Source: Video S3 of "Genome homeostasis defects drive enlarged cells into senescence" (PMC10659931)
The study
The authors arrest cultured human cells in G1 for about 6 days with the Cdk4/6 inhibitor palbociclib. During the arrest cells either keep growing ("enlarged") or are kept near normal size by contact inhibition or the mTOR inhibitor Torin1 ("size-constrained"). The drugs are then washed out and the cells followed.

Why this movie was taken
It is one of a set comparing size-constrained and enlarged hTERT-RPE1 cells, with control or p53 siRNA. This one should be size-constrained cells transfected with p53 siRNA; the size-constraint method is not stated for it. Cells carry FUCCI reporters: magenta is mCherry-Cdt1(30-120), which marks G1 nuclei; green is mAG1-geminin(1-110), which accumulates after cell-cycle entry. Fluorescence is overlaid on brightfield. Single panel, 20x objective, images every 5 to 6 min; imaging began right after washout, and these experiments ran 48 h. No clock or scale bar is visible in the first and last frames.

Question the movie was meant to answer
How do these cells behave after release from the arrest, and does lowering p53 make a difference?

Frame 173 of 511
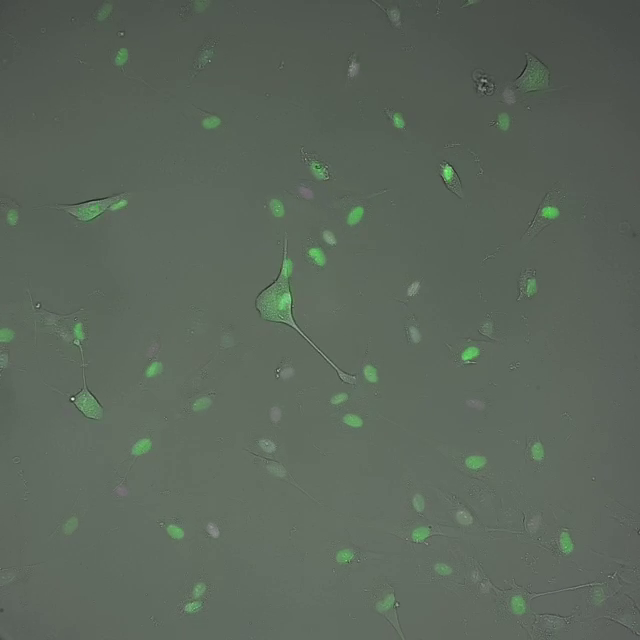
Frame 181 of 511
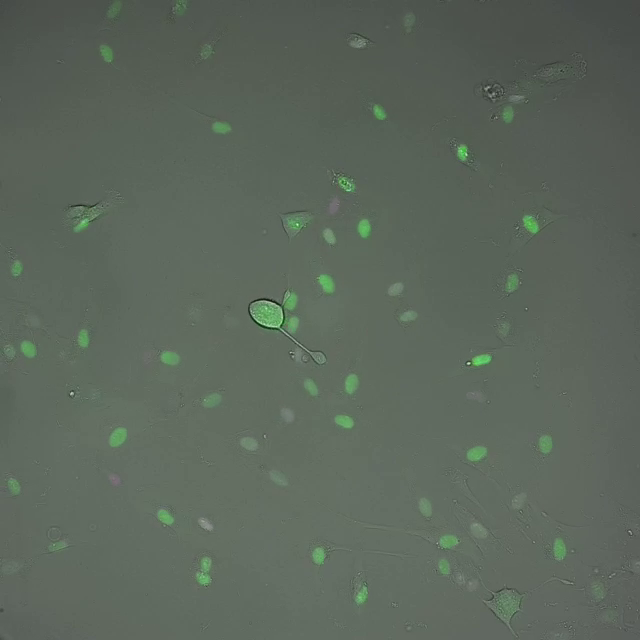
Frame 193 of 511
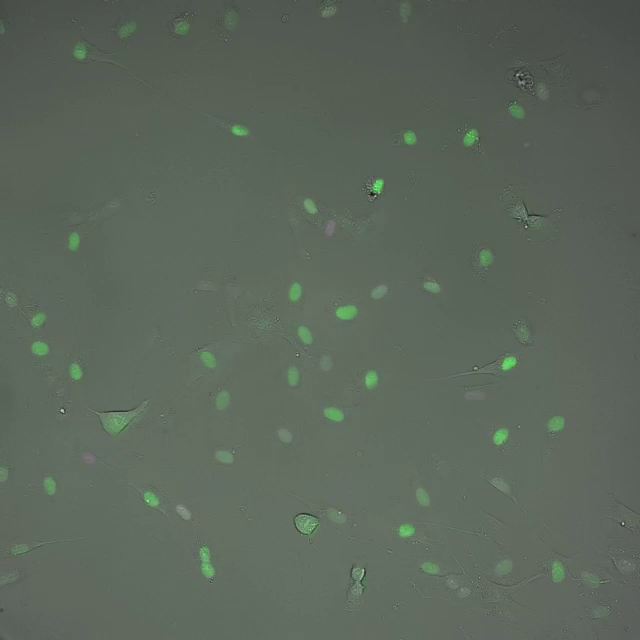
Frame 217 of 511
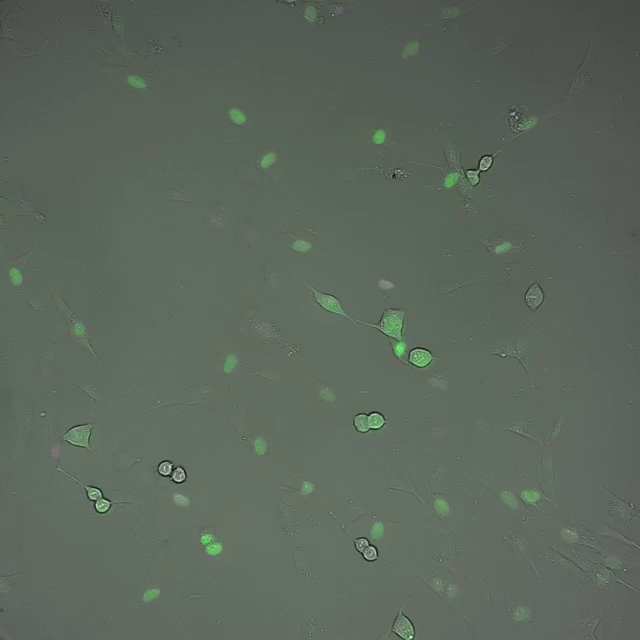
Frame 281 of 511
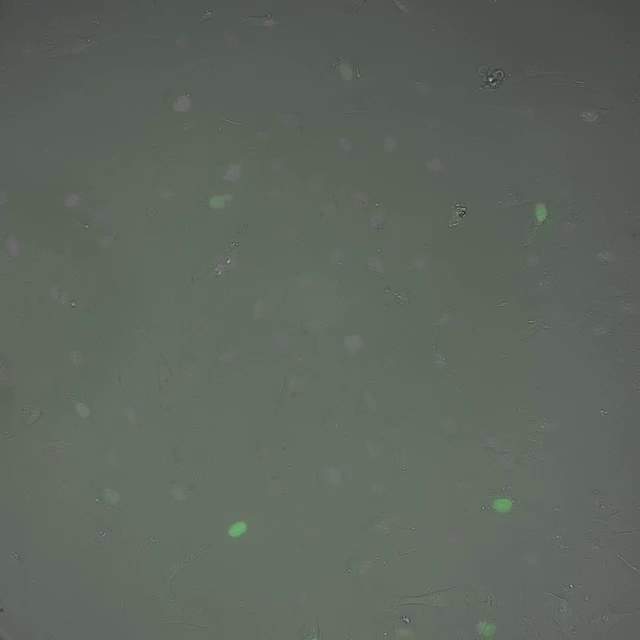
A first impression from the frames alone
A cell leaves a long mitosis without dividing and stays Cdt1-only to the end despite p53 siRNA. Seen: this cell has one of the largest starting nuclei. It holds geminin throughout for about 90 to 110 minutes, flattens with no furrow or daughter pair, then regains Cdt1 and never regains geminin over the remaining 27 to 32 hours, while most neighbours cycle again. Established: delayed mitosis or tetraploidy can impose a p53-dependent G1 arrest. Inference: slippage or failed cytokinesis was followed by lasting withdrawal. The cell either kept enough p53 or met a p53-independent block. It was one of the largest cells in a size-constrained set, so it may have escaped the constraint and behaved like an enlarged cell. Two overlapping interphase neighbours and a tail that was never severed may also have hindered rounding.

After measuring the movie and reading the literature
Oversized cell fails division, then stays G1-like
In a culture of mostly size-limited cells with p53 lowered, one cell, the one with the largest nucleus, rounded up for about 100 minutes, flattened without dividing, formed a lobed nucleus and was not seen to re-enter the cycle before the movie ended about 30 hours later.

What cannot be tested comes first: this is one cell, with no measure of p53, p21, DNA content or damage, so neither the cause of its failure nor of its arrest is shown.

What is seen is solid. At washout it has the largest G1 nucleus in the field: half-maximum area 198 px, movie median 93, next 140, against medians of 160 and 170 in the two large-nucleus movies. It enters the cycle, geminin disperses at frame 169, it rounds incompletely with a long tail, and it flattens at 187, 90-108 min later, without furrow or sister. Among about 42 rounded first-wave cells it is the only one with no furrow; about 40 split in two, and one further cell was delayed and spread as one mass. Two full-rate controls took about 5-9 frames.

Afterwards geminin fades, Cdt1 appears by about frame 229, and the nucleus becomes two-lobed, then multilobed. The green-minus-magenta signal is never positive after frame 230, while dozens of neighbours turn green. This is a G1-like state to the end of the movie, 27-32 h after flattening; permanence is inferred.

Several results narrow the reading. The second-largest nucleus and the second-brightest cell both divided, so no graded size effect is shown. The second abnormal cell could be traced neither forward nor back. An undivided mitosis also occurs in the probable size-constrained control, without a size measurement. In the probable enlarged siP53 movie one fragmented nucleus stays Cdt1-only, but other lobed nuclei regain geminin.

The paper reports this failure for enlarged cells and links it to nuclear area (Fig 1K-L). Fig 2F-G also plot one fragmentation event in constrained siP53 cells, although the text calls such phenotypes exclusive to enlarged cells. Fig S2F shows a size tail in the contact-inhibited population that overlaps the enlarged range, which makes an escapee plausible. The text says siP53 cells continue cycling even after mitotic catastrophe, yet Fig 2I leaves about three quarters of enlarged siP53 cells in G1 at 48 h; one arrested cell fits that.

So the escape-from-constraint idea is plausible and probably right for this cell. The choice between residual p53 and a p53-independent block stays open; p53-null mouse fibroblasts enter S phase after failed cytokinesis, which argues weakly for residual p53. What remains new is the later history of one rare failed cell.

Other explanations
For the lasting G1-like state: 1) residual p53 in this cell after siRNA, about 0.5. FOR: siRNA; authors raise incomplete depletion for MCF7. AGAINST: bulk p21 loss in Fig 2C. Untestable per cell.
2) p53-independent block or simply a long second G1, about 0.4. FOR: Fig 2I leaves about 75% of enlarged siP53 cells in G1 at 48 h. AGAINST: text says siP53 cells continue cycling even after mitotic catastrophe, and lobed nuclei in other5 do become green.
For the failed mitosis: 3) starting polyploidy, about 0.35, compatible with the main reading. FOR: about 2-fold nuclear area. AGAINST: growth alone gives nearly this size in other4 and other5; Cdt1 intensity is not ploidy.
4) Chance failure unrelated to size, about 0.25. FOR: one undivided cell also in other2; 2 of 2 other large cells divided. AGAINST: the one failure is the single largest nucleus.
5) Hindrance by overlapping nuclei or tail, about 0.1. FOR: contact visible. AGAINST: tailed cells divided.
6) Identity error, missed furrow or reporter loss, below 0.05. AGAINST; strong geminin before mitosis; green neighbours at the end.

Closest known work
Nearest: PMC10659931 (source, opened). Same: long failed mitosis, lobed nuclei, withdrawal, link to nuclear area, and one plotted fragmentation event in constrained siP53 cells. Left as new: the later history of one such cell, G1-like for about 30 h despite p53 siRNA.
PMC8922273 (opened, keyword passages plus abstract): palbociclib release gives p53-dependent withdrawal; cells that fail to withdraw missegregate chromosomes. Differs: no size sorting; no matching post-failure single-cell arrest in the passages read.
PMC554097 (opened, keyword passages): fibroblasts arrest in G1 after failed cytokinesis under some drugs, attributed to damage, not ploidy; p53-null MEFs enter S. Differs: drug-induced, other cells; predicts cycling without p53.
PMC12316910, PMC4946878, PMC5287111: abstracts in search only, not opened; p53-dependent arrest after long mitosis or extra centrosomes, and G2 bypass.

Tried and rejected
Missed cleavage or departing sister: rejected at full rate. Tail-tip nucleus as daughter: earlier separate cell. Identity swap: rejected by eye. Frozen frames: none. Area inflated by brightness: half-maximum ranks it first too. Granular patch at frame 161 as a second failure: fresh daughters. 'Largest cells fail' as a rule: rejected, 2 of 2 other resolved large cells divided. Second abnormal cell as a repeat of the arrest: its fate was lost and its origin was not traced (the script in a check gave no output). Size estimate for other1: failed, no nuclei passed.

